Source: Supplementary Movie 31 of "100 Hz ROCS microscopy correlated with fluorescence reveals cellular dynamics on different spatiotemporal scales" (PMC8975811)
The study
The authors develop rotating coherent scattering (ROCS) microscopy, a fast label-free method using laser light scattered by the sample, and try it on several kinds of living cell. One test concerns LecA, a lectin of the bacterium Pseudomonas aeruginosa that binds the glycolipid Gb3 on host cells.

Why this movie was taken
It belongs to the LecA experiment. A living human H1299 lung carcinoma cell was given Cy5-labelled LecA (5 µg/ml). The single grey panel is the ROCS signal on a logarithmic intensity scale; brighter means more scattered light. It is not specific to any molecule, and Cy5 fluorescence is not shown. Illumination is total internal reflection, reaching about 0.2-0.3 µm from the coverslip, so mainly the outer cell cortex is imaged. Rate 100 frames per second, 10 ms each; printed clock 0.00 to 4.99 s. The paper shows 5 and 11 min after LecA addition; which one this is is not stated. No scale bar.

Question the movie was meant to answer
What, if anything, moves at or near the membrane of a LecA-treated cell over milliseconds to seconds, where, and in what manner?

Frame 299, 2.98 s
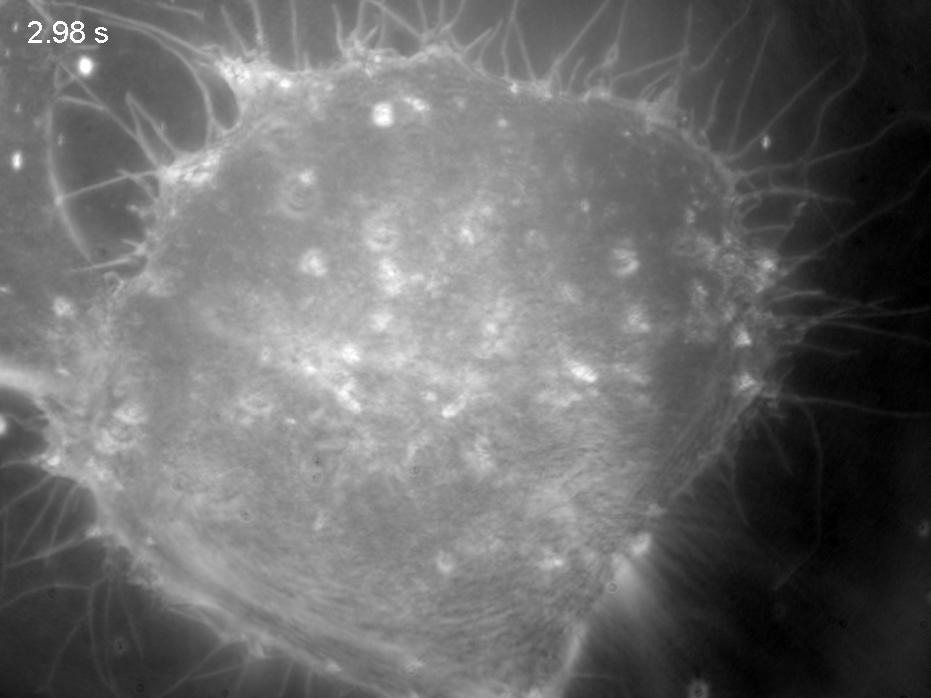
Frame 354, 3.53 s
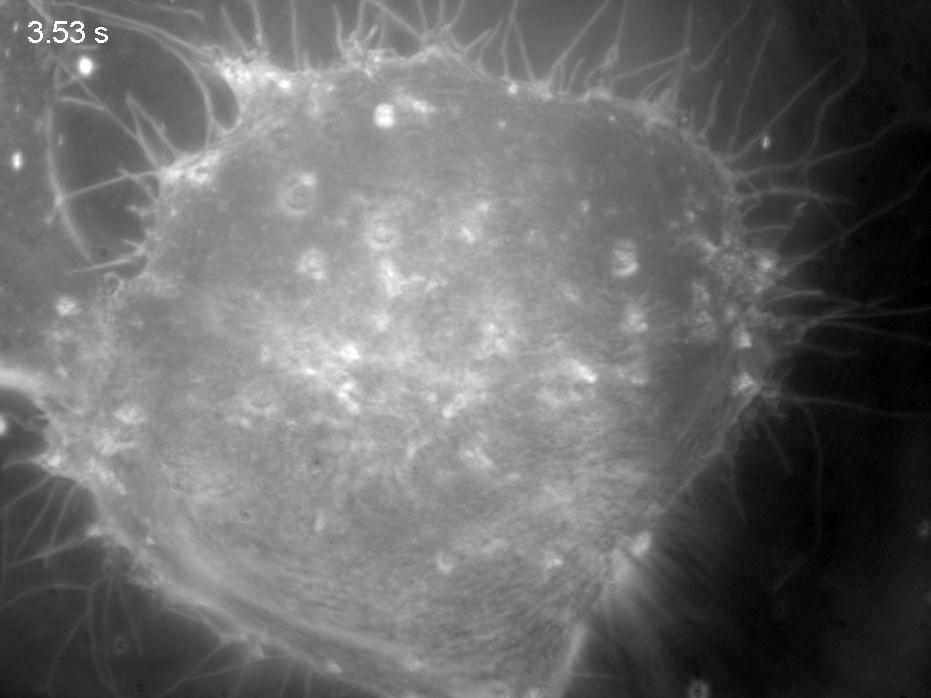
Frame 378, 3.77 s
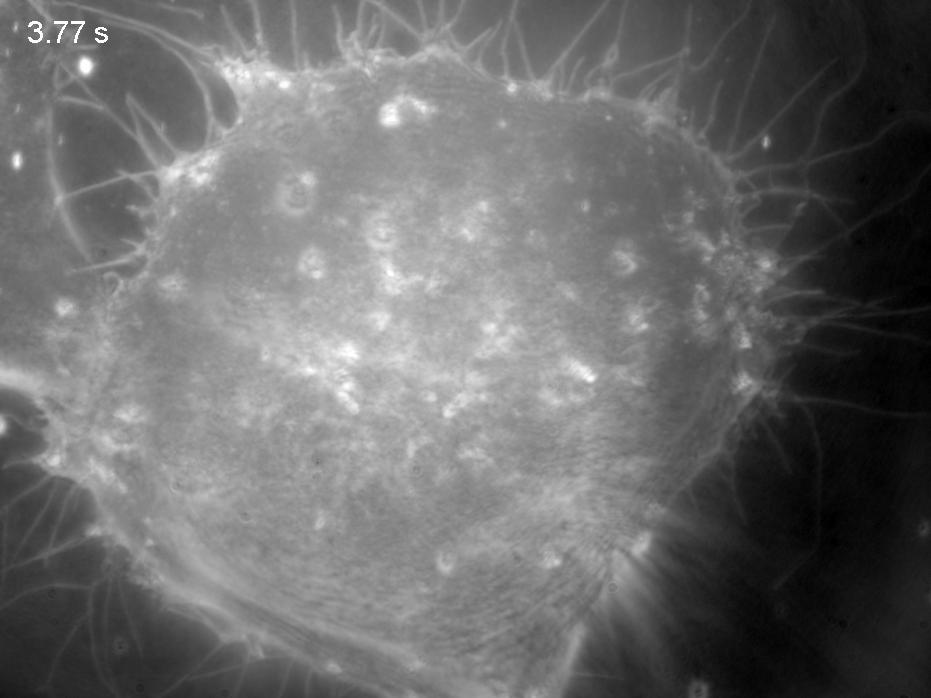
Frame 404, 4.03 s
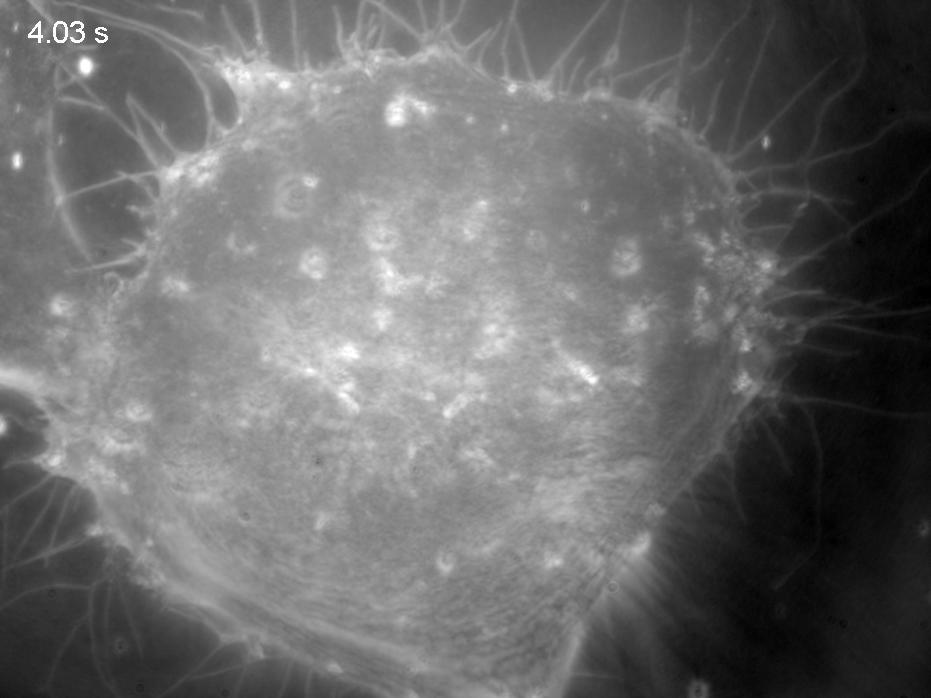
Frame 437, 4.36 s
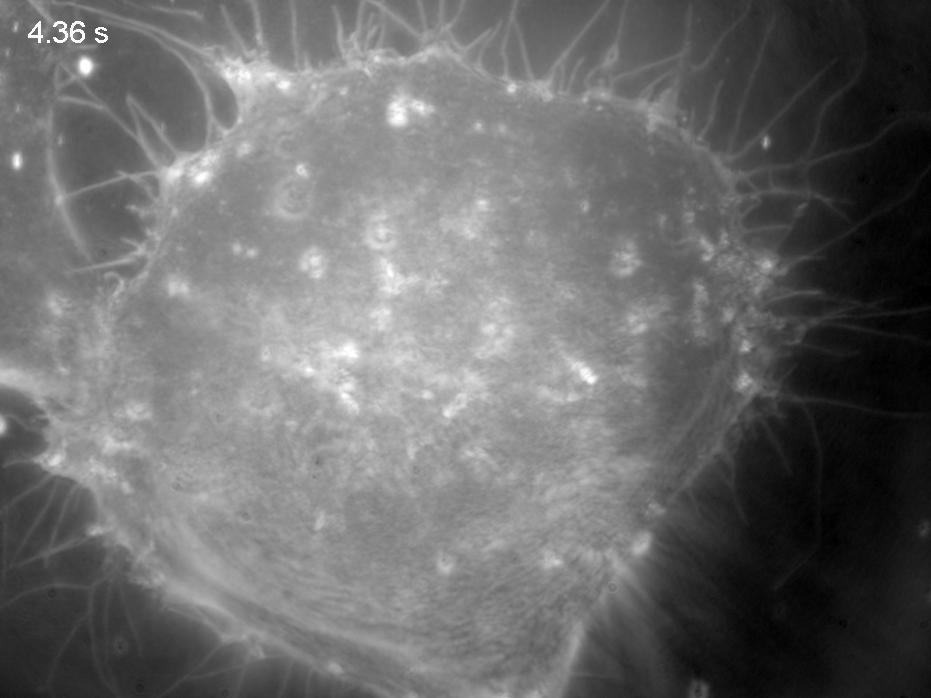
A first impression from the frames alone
A granular scatterer appears on a stationary margin and stays to the end. Seen in frames: the margin here is a plain thin line through about 2.4 s. By about 2.70 s a small speckled, rosette-like body sits on it, and it is still at the same place at 4.99 s. The notes do not mention it. Most events in this movie flicker and reverse, but this change is one-way for over 2 s. Inference: it could be a vesicle cluster or organelle arriving and docking at the edge, a small membrane ruffle or fold, an adhesion-associated structure, or a LecA/Gb3 patch becoming large enough to scatter. The internal speckle suggests several sub-resolution scatterers. Scattering alone cannot tell these apart.

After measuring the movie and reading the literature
Speckled body sharpens on cell edge and stays
In one cell, about 2.2 to 2.8 seconds into a five-second movie, a faint patch on the lower right edge sharpens in place into a speckled body about half a micrometre across and stays to the end; what it is, and whether the lectin has anything to do with it, is untested.

Untested first: there is no untreated H1299 movie, no depth data and no second cell in which this event was sought. Everything below is 1 event in 1 cell.

On the lower right edge of this LecA-treated cell a speckled body, about 0.7 by 0.5 um, appears and stays. Its fine pattern is absent to frame 220, takes shape between frames 220 and 285 (2.2-2.8 s), then matches its late form at 0.88-0.97 to 4.99 s. The image does not drift, no frames repeat, and the bright neighbour keeps its pattern. Only 1 of 518 random cell patches was as one-way. Still, a whole-frame search finds 48 newly persistent and 45 lost regions, several as one-way, so the event is not unique in this cell.

Two details change its meaning. The margin was not empty: a fainter, broader, shifting speckle is there from about 0.6-1 s, and kymographs show no lateral arrival. And fine contrast rises from 3.4-5.4 to 5.7-8.5 grey levels while total light barely rises. That favours something coming into focus or being pressed nearer the glass. Against this, the precursor's contrast dips near frame 170, and fan light fades over the same period, with whole-movie correlations of -0.19 to -0.67, so partial unmasking is possible. Within epochs the correlation with the fan is mixed (-0.52 to 0.49), which does not support a body that merely follows the fan.

Movie 30 is the same recording, frame for frame, with Cy5-LecA differences beside it. Local registration with bright spots masked puts a Cy5 spot about 0.16 um from the body, with an error of several pixels. That spot fluctuates from the first differences, so LecA did not first arrive when the body formed. The match is post hoc and at unregistered coordinates Cy5 was like background. Persistence beyond 5 s could not be shown.

The paper describes focused particles on the membrane and defocused ones below it in this cell, possibly LecA clusters and endosomes, with examples elsewhere. Fig. 7 and Fig. S8 do not mark this body. Earlier ROCS work ascribes such speckle to unresolved bundles and vesicles; confocal iSCAT shows contrast changing with axial position.

Verdict: real and correctly placed; onset slightly early and the edge not plain before. Best read, by inference, as in-place focusing or apposition, a new instance of a described kind. Cause, identity and any link to LecA are open; a two-plane recording with registered Cy5 intensity would decide.

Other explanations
1. Membrane or ruffle fold, or the edge settling locally: about 20%. For: it sits on the margin. Against: neighbouring margin (0.79-0.97) and bright structure keep their patterns. Overlaps with the best explanation.
2. An existing LecA/Gb3 patch compacting or growing: about 10%. For: Cy5 spot matched within error; its first ten differences sum to +415 display units and the other 24 to about +54. Against: single-difference SD about 45, mean 13.8 +/- 7.7, post hoc, differences only; the authors found no link between LecA uptake and ROCS activity.
3. Unmasking of an already present structure as fan light or cortex texture fades: about 7%. For: whole-movie r -0.67 and -0.50 with fan light. Against: within-epoch values at those places are weak (-0.35 to 0.02), and the early pattern is uncorrelated with the late one.
4. Vesicle or organelle arriving laterally and docking: about 5%. Against: no track.
5. Fan fringe or cortex speckle without an object: about 3%. Against: pattern stable for 2 s. Drift, display and splice artefacts are excluded.

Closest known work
PMC8975811 (opened; nearest, the source): same recording, focused versus defocused particles. Left as new: only the time course and place of one unmarked margin body.
PMC4964612 (opened, passages): earlier TIR-ROCS; unresolved bundles and vesicles are overlaid with speckle whose changes report cortex activity. No such edge event in the passages read.
PMC10081331 (opened, passages): confocal iSCAT in COS-7; label-free particle contrast changes with axial position, about 65% of detected particles are clathrin pits. Different method, cell and time scale (75 s).
PMC3349663 and PMC8038999 (not opened; abstracts only): TIRF of dense-core vesicles near the membrane; the Gb3/CD59/flotillin domain bound by LecA.

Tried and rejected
Drift, repeated frames, codec steps. Lateral arrival. The right-margin rosette is another structure. Following the body past 5 s in Movie 30: one-frame differences at every fourth frame cannot be summed, and template fit of the differences was 0.29-0.41 against a null of 0.23-0.29 after 2 s, 0.26-0.32 against 0.31-0.34 before; later windows overlap the null, so persistence past 4.99 s is unproven. Cy5 read at unregistered coordinates was like background (SD 7.9 against 6.8 outside), not counted because the panels are offset. Whole-image registration failed (best r 0.043); local ones peak at only r 0.13-0.23. Two supplement pages could not be shown.

